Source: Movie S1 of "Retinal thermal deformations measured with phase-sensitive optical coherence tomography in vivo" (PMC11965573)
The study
The authors briefly heat the retina of living, anaesthetised pigmented rats with a laser and use phase-sensitive OCT to measure changes in optical path length (OPL), aiming to estimate temperature rise for retinal laser therapy. They compare wild-type Long Evans rats with Royal College of Surgeons (RCS) rats, whose photoreceptors degenerate.

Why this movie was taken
It is the RCS example; a companion movie shows wild type. Cross-sections (B-scans) were captured at 10 kHz. A 532 nm beam, aligned to the centre of the imaged line, was applied for 10 ms; t = 0 is apparently laser onset. Top: structural image (grey, intensity in dB). Middle: OPL change relative to the first frame, after motion correction and referencing to the lateral image edges (blue negative, red positive, ±350 nm); it combines tissue displacement and refractive index change. Bottom: the two merged. Layers are not labelled. Printed clock: -5.0 to 40.0 ms. Scale bars: axial 70 µm, lateral 50 µm.

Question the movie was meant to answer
Where, when and in which direction does OPL change across the depth and width of a degenerate retina around a laser pulse?

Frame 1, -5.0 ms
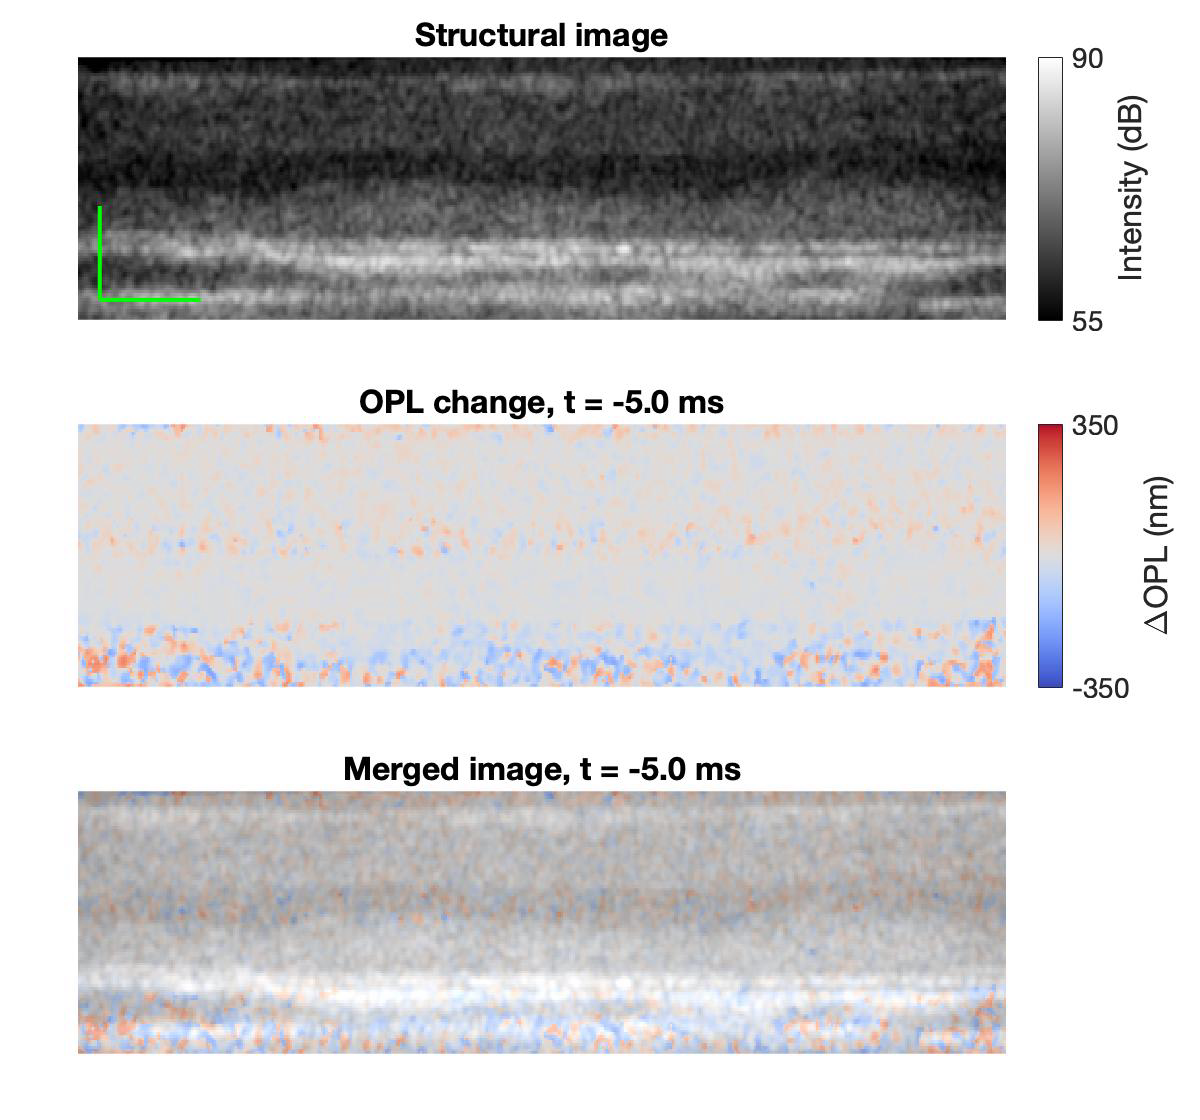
The tissue is the living retina of an RCS rat, lying on the retinal pigment epithelium (RPE) and choroid. The RPE normally engulfs shed photoreceptor outer-segment tips. In RCS rats a Mertk mutation is known to block this, so debris accumulates and photoreceptors die, while inner neurons persist longer. By position, the faint innermost line is probably the vitreal surface with its nerve fibres, followed by the inner plexiform layer and the weakly scattering inner nuclear layer. The grey zone beneath probably holds debris and photoreceptor remnants, and the strongly scattering bands the RPE and Bruch's membrane, above the choroid. I see no clear ordered stack of outer-retinal bands, consistent with degeneration.

Melanin in the RPE and choroid should absorb most of the 532 nm pulse. Heat spreading from there would expand tissue and lower the refractive index of its water, with competing effects on OPL.

Five milliseconds before the laser, the retina is at baseline: OPL is near zero across the outer retina, with no pattern centred on the future beam. Mixed-sign speckle in the inner nuclear layer probably reflects weak backscatter. The stronger speckle below the RPE probably comes from flowing choroidal blood and multiple scattering, which destabilise phase, so it is not evidence of heating.

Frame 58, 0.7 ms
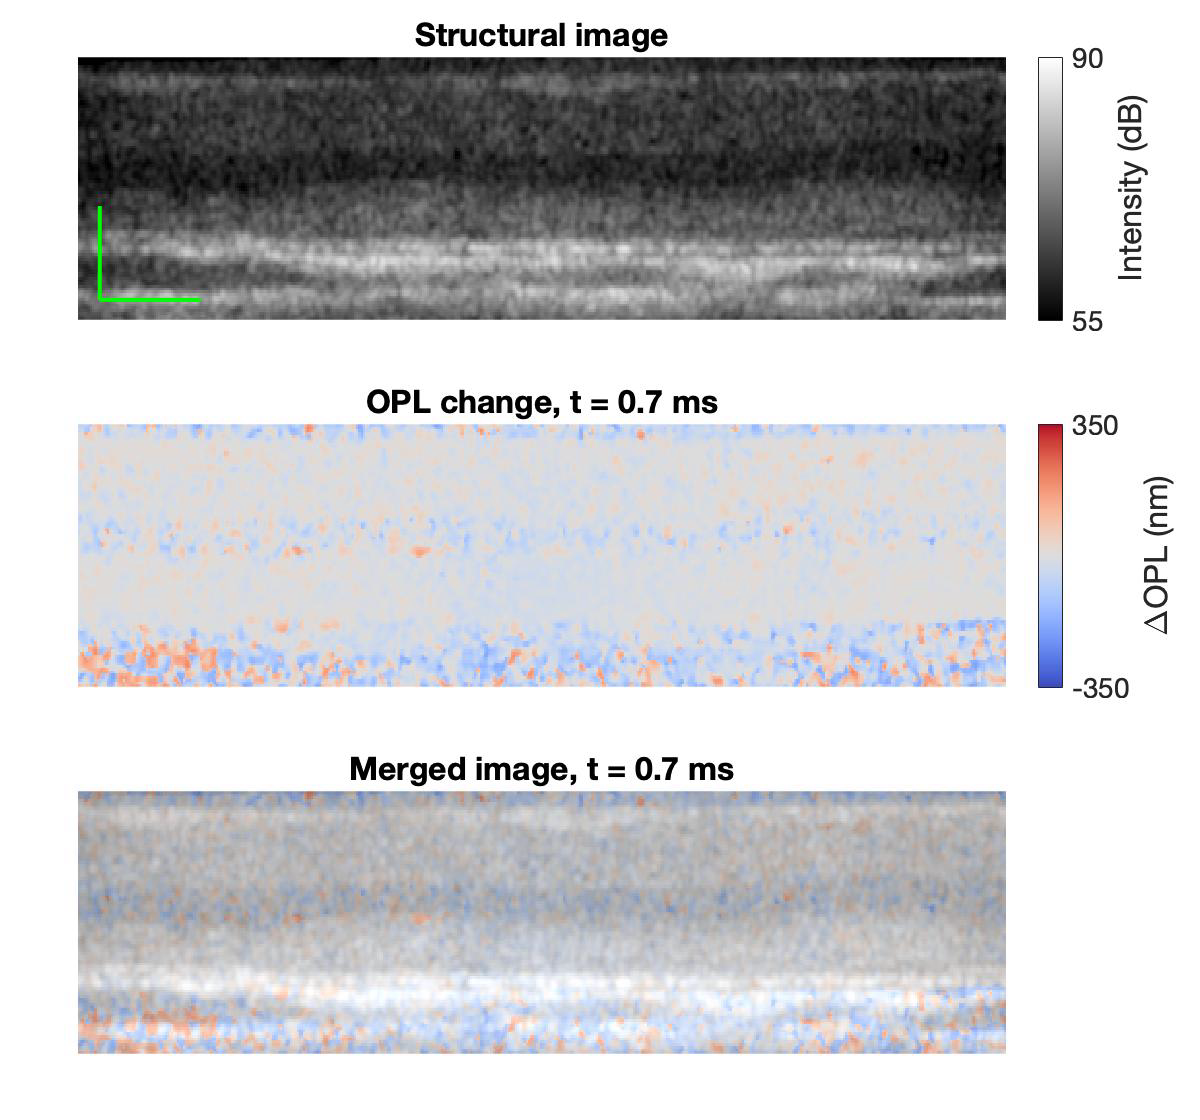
Less than a millisecond into the pulse, the degenerate retina is already responding through most of its depth. From about 0.4-0.5 ms a negative OPL shift has grown around the beam axis, reaching about 25 nm in the grey debris zone and slightly less in the pigmented band beneath it. It is about half as large in the inner plexiform layer and at the vitreal nerve-fibre line. All these layers were near zero at laser onset.

The likely cause is absorption by melanin in the RPE and choroid. In water-like tissue, heat diffuses only about 20 µm in 0.7 ms, so the inner retina should still be cool. A mechanical push crosses it far faster than heat, so the near-simultaneous start favours expansion near the pigment, driving overlying tissue toward the vitreous and shortening its optical path. Index loss would act in the same direction, but only where heat has arrived.

The negative drift in the inner nuclear layer and at the vitreal edge began before the laser and spans the full width, so most of it is not heating. The layers show no structural change.

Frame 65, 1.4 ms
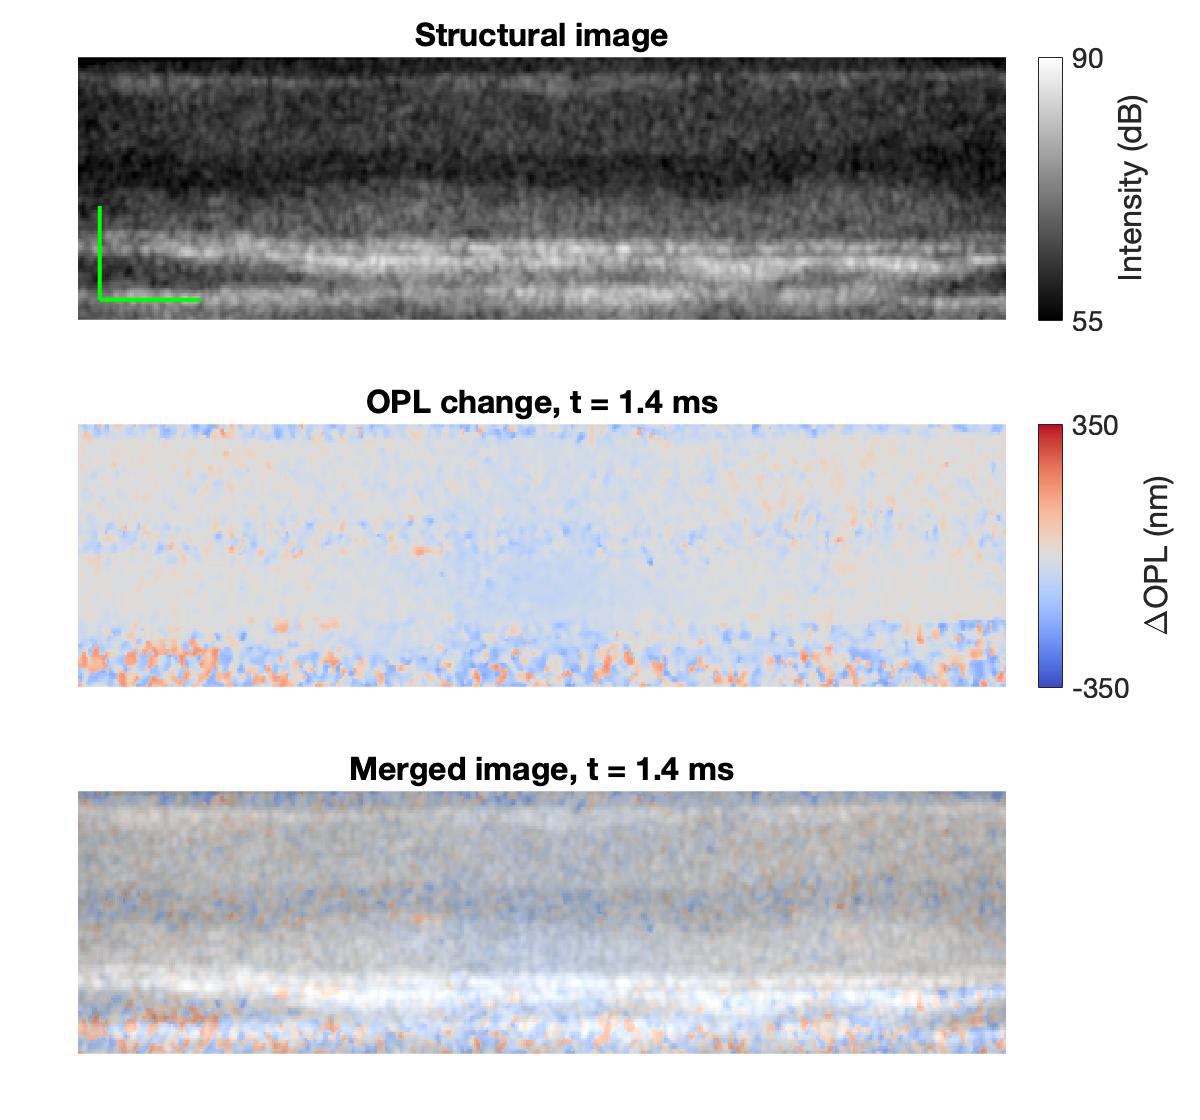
The degenerate retina is now clearly responding, and its response is building while the laser stays on. The negative OPL shift on the beam axis has deepened steadily since 0.7 ms, to about 55-60 nm in the debris zone. There it is about 110 µm wide at half its depth and fades sideways to near zero, as expected if pigment under the beam is the source.

The inner plexiform layer keeps pace at about half that size, only slightly weaker toward the vitreous. That layer lies too far from the RPE for heat to have reached it (diffusion covers about 30 µm by now), so this supports tissue being pushed inward. The push probably weakens as soft overlying tissue compresses or spreads sideways. In the debris zone, warming from below may now add index loss, which OPL alone cannot separate from movement.

The inner pigmented band, and the tissue just beneath the pigmented bands, also shift negative by about 40-50 nm, so this part of the choroid shows no sign of outward movement. Deeper choroidal phase remains unreadable. The layers keep their structure, so the movement is far below OCT's axial resolution.

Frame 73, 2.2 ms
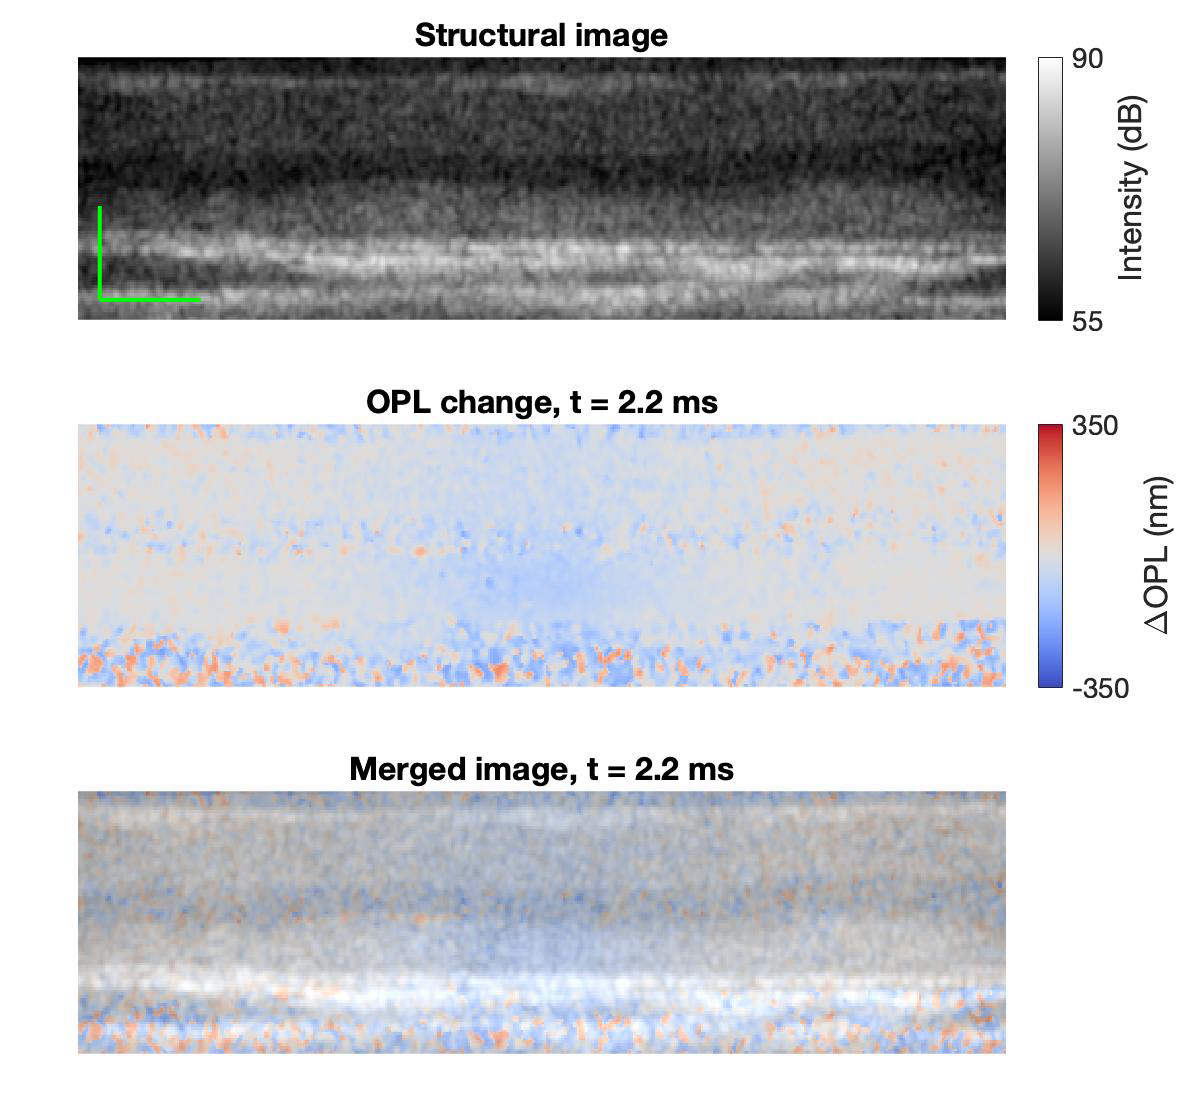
The degenerate retina keeps being driven inward while the laser is on. The negative OPL shift in the debris zone deepens smoothly, to about 90 nm on the axis, with no sign of levelling off. It stays concentrated in about the central 110 µm, with the flanks near zero, so the pigmented source is still heating faster than heat escapes.

The inner plexiform layer's shift has also strengthened, to about 45-50 nm, and is nearly uniform out to the vitreal nerve-fibre line. Heat has diffused only about 35 µm, so these layers are probably still cool and simply being carried inward together. Within the debris zone, the shift is strongest midway and falls to about 65-75 nm in the inner pigmented band. Index loss alone should add up with depth and peak deepest, so this favours expansion, which accumulates away from the pigment. Warming has probably now reached much of this zone, however: a 10 °C rise over 30 µm would cut OPL by a few tens of nanometres, so index loss may contribute substantially.

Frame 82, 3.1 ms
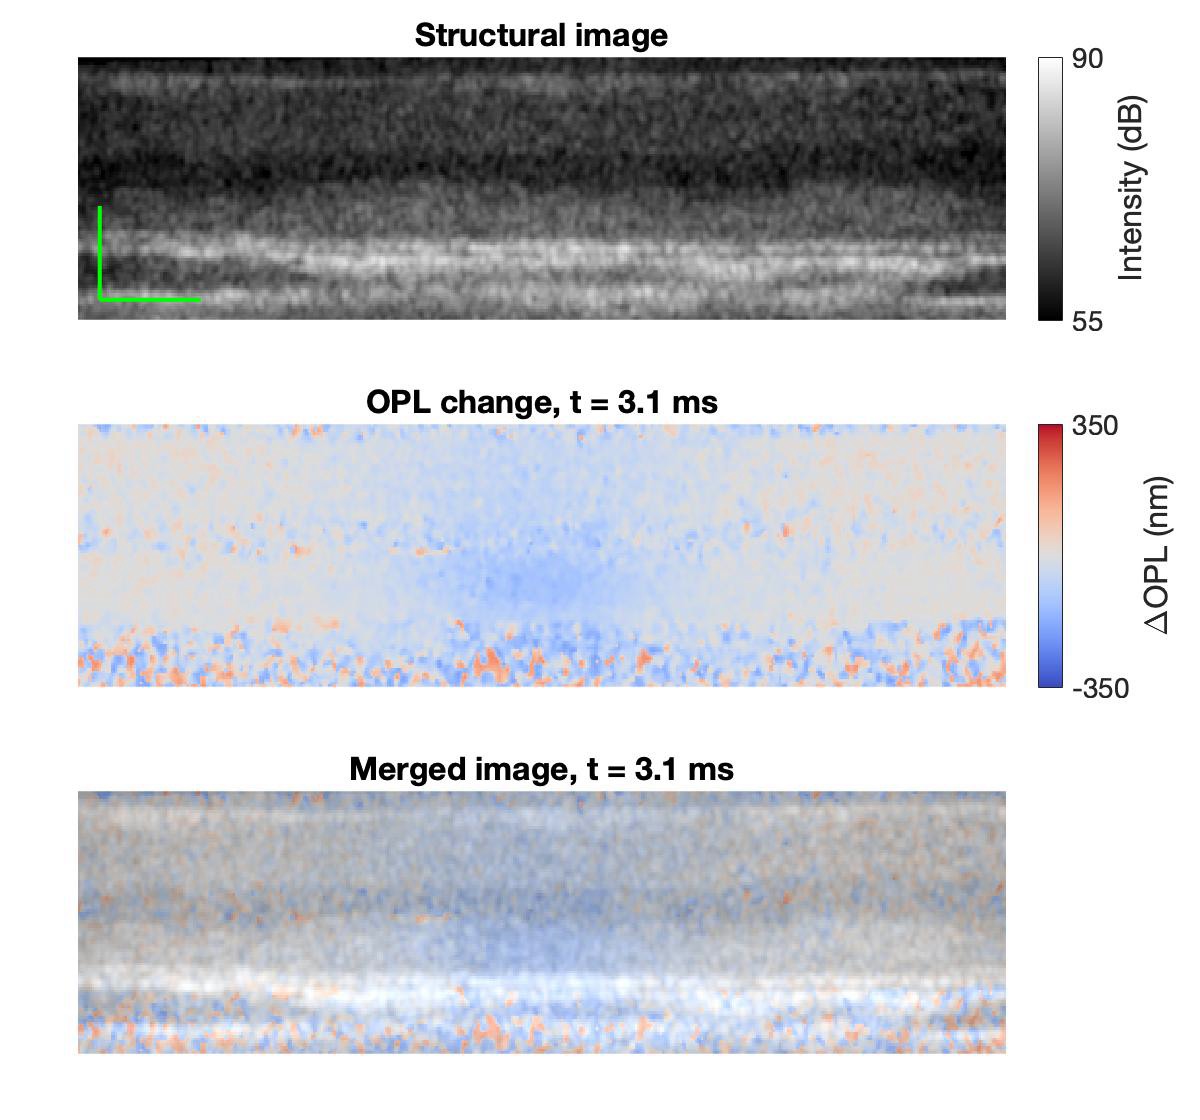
The degenerate retina is still being driven inward, with no plateau as the laser stays on. The negative OPL shift on the beam axis has deepened gradually to about 125 nm. It remains strongest midway through the debris zone and fades sideways without clear widening, so pigment under the beam still sets its footprint.

The inner nuclear layer is moving too. Its speckle averages about 60 nm more negative above the beam than on the flanks, unlike the full-width drift seen before the laser, and matches the shift in the inner plexiform layer. Heat has diffused only about 40 µm, reaching roughly the inner edge of the debris zone, so displacement remains the better explanation farther inward.

The inner pigmented band has itself shifted negative by about 90-100 nm, and tissue just beneath the pigmented bands has followed by a similar amount. Light returning from them also crosses the warmed debris zone, so index loss above could contribute. Positive speckle deeper in the choroid is barely commoner under the beam than on the flanks, so nothing here shows pigmented tissue expanding outward.

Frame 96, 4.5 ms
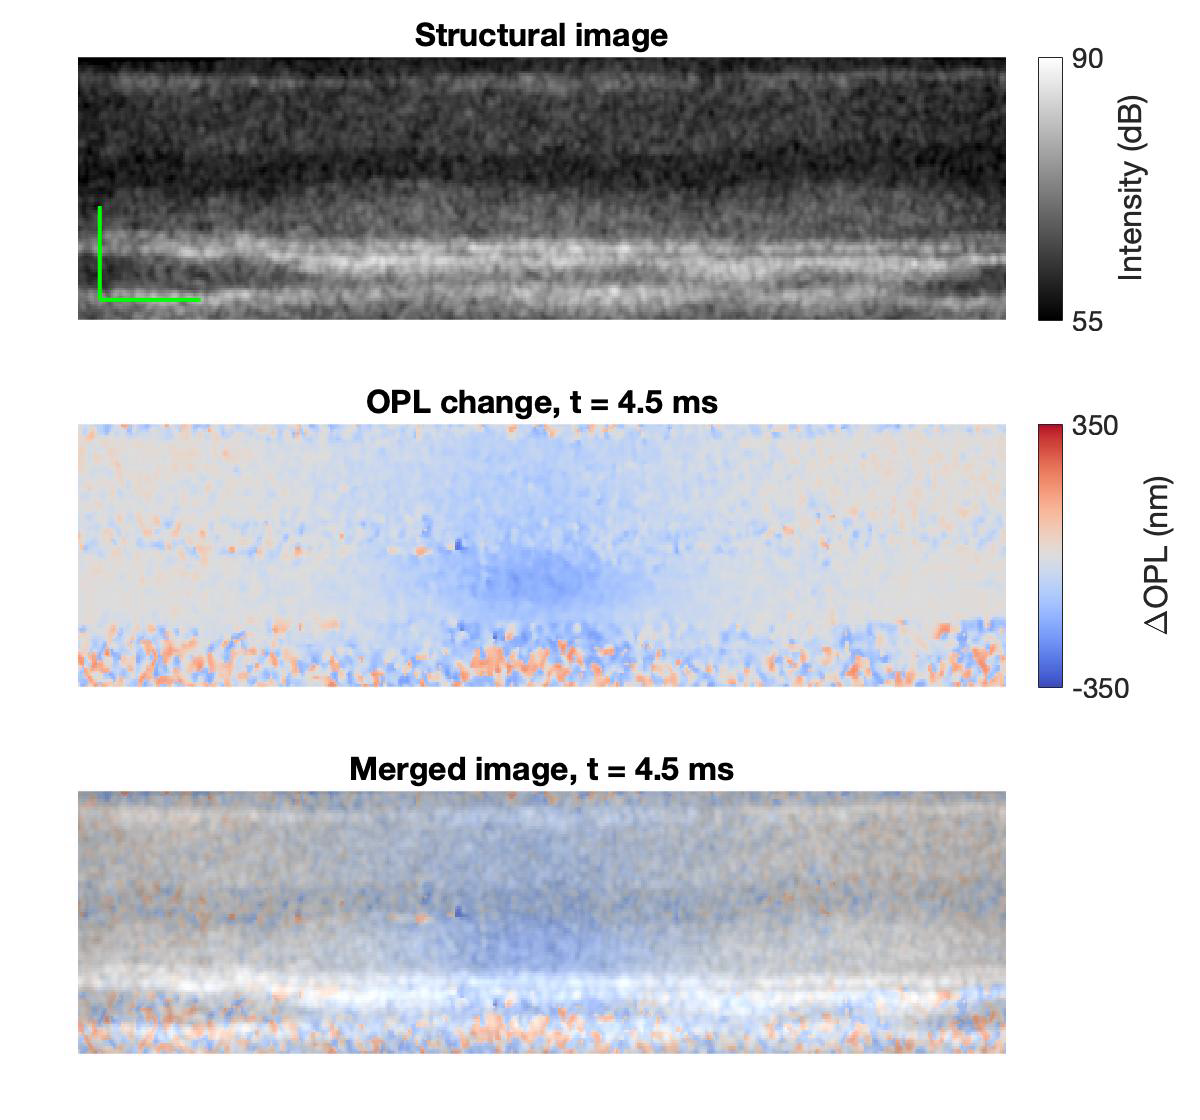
The degenerate retina is still being pushed inward nearly halfway through the pulse, so heat still enters the pigmented layer faster than it escapes. On the beam axis, the debris zone's negative OPL shift has deepened smoothly to about 165 nm, still strongest midway through the zone. The inner plexiform layer's shift has grown too, but it is weaker and more spread out sideways (about 150 µm wide at half its depth, against 115 µm). That is what soft tissue would probably do, sharing a local push over a wider area. Heat has diffused about 50 µm, into the inner nuclear layer, so index loss may now steepen the drop between these layers, while the inner plexiform layer is probably still mostly cool.

Beneath the RPE, positive patches have become more common under the beam. Tissue just below the pigmented bands was becoming steadily more negative until now, and phase there appears bounded near ±200 nm. The new positive values are therefore probably a strong negative shift that has wrapped around, not tissue displaced outward.

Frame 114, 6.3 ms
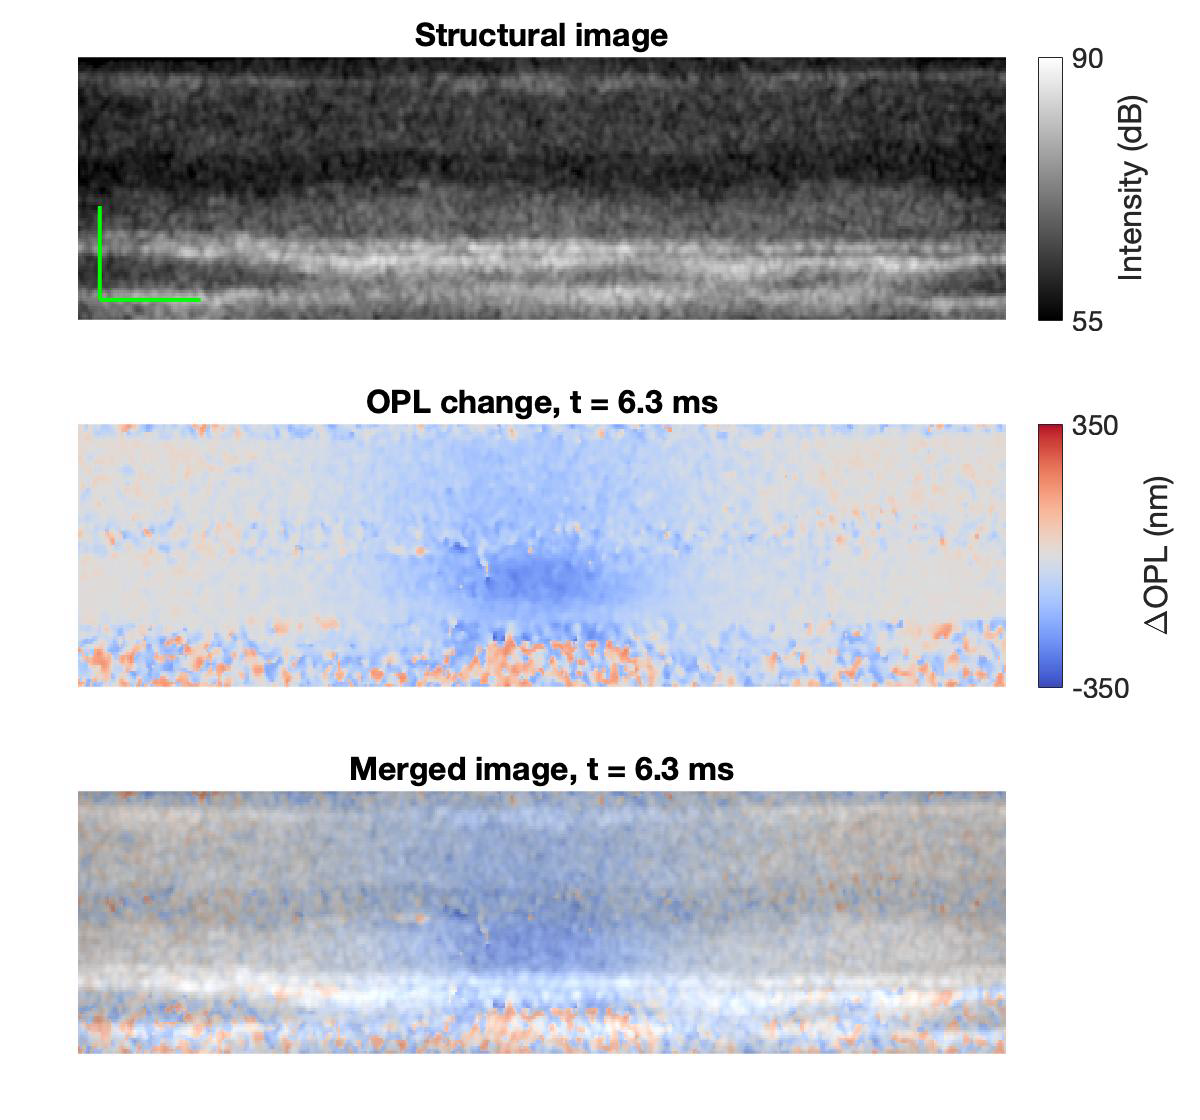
The pigmented tissue is still heating and driving the retina inward. The debris zone's negative shift has deepened to about 215 nm, still without a plateau and strongest midway, and the inner pigmented band has shifted the same way by about 150-165 nm. The inner plexiform layer has followed, more weakly. Heat has diffused about 60 µm, reaching into the inner nuclear layer, so the inner plexiform layer is probably still being carried more than warmed. Isolated positive pixels around the inner nuclear layer come and go, so they are not reversed motion.

Beneath the RPE, the positive patch has filled in across about the central 100 µm. It matches the beam's width while flank speckle stays mixed in sign, so it is linked to the heating. Yet the tissue just beneath the pigmented bands first went negative along with the retina, then flipped abruptly from near the lower phase limit to positive. Phase wrapping of a continuing negative shift explains that better than tissue suddenly reversing to move outward. The sharp sign boundary therefore probably does not mark a depth from which tissue is pushed both ways.

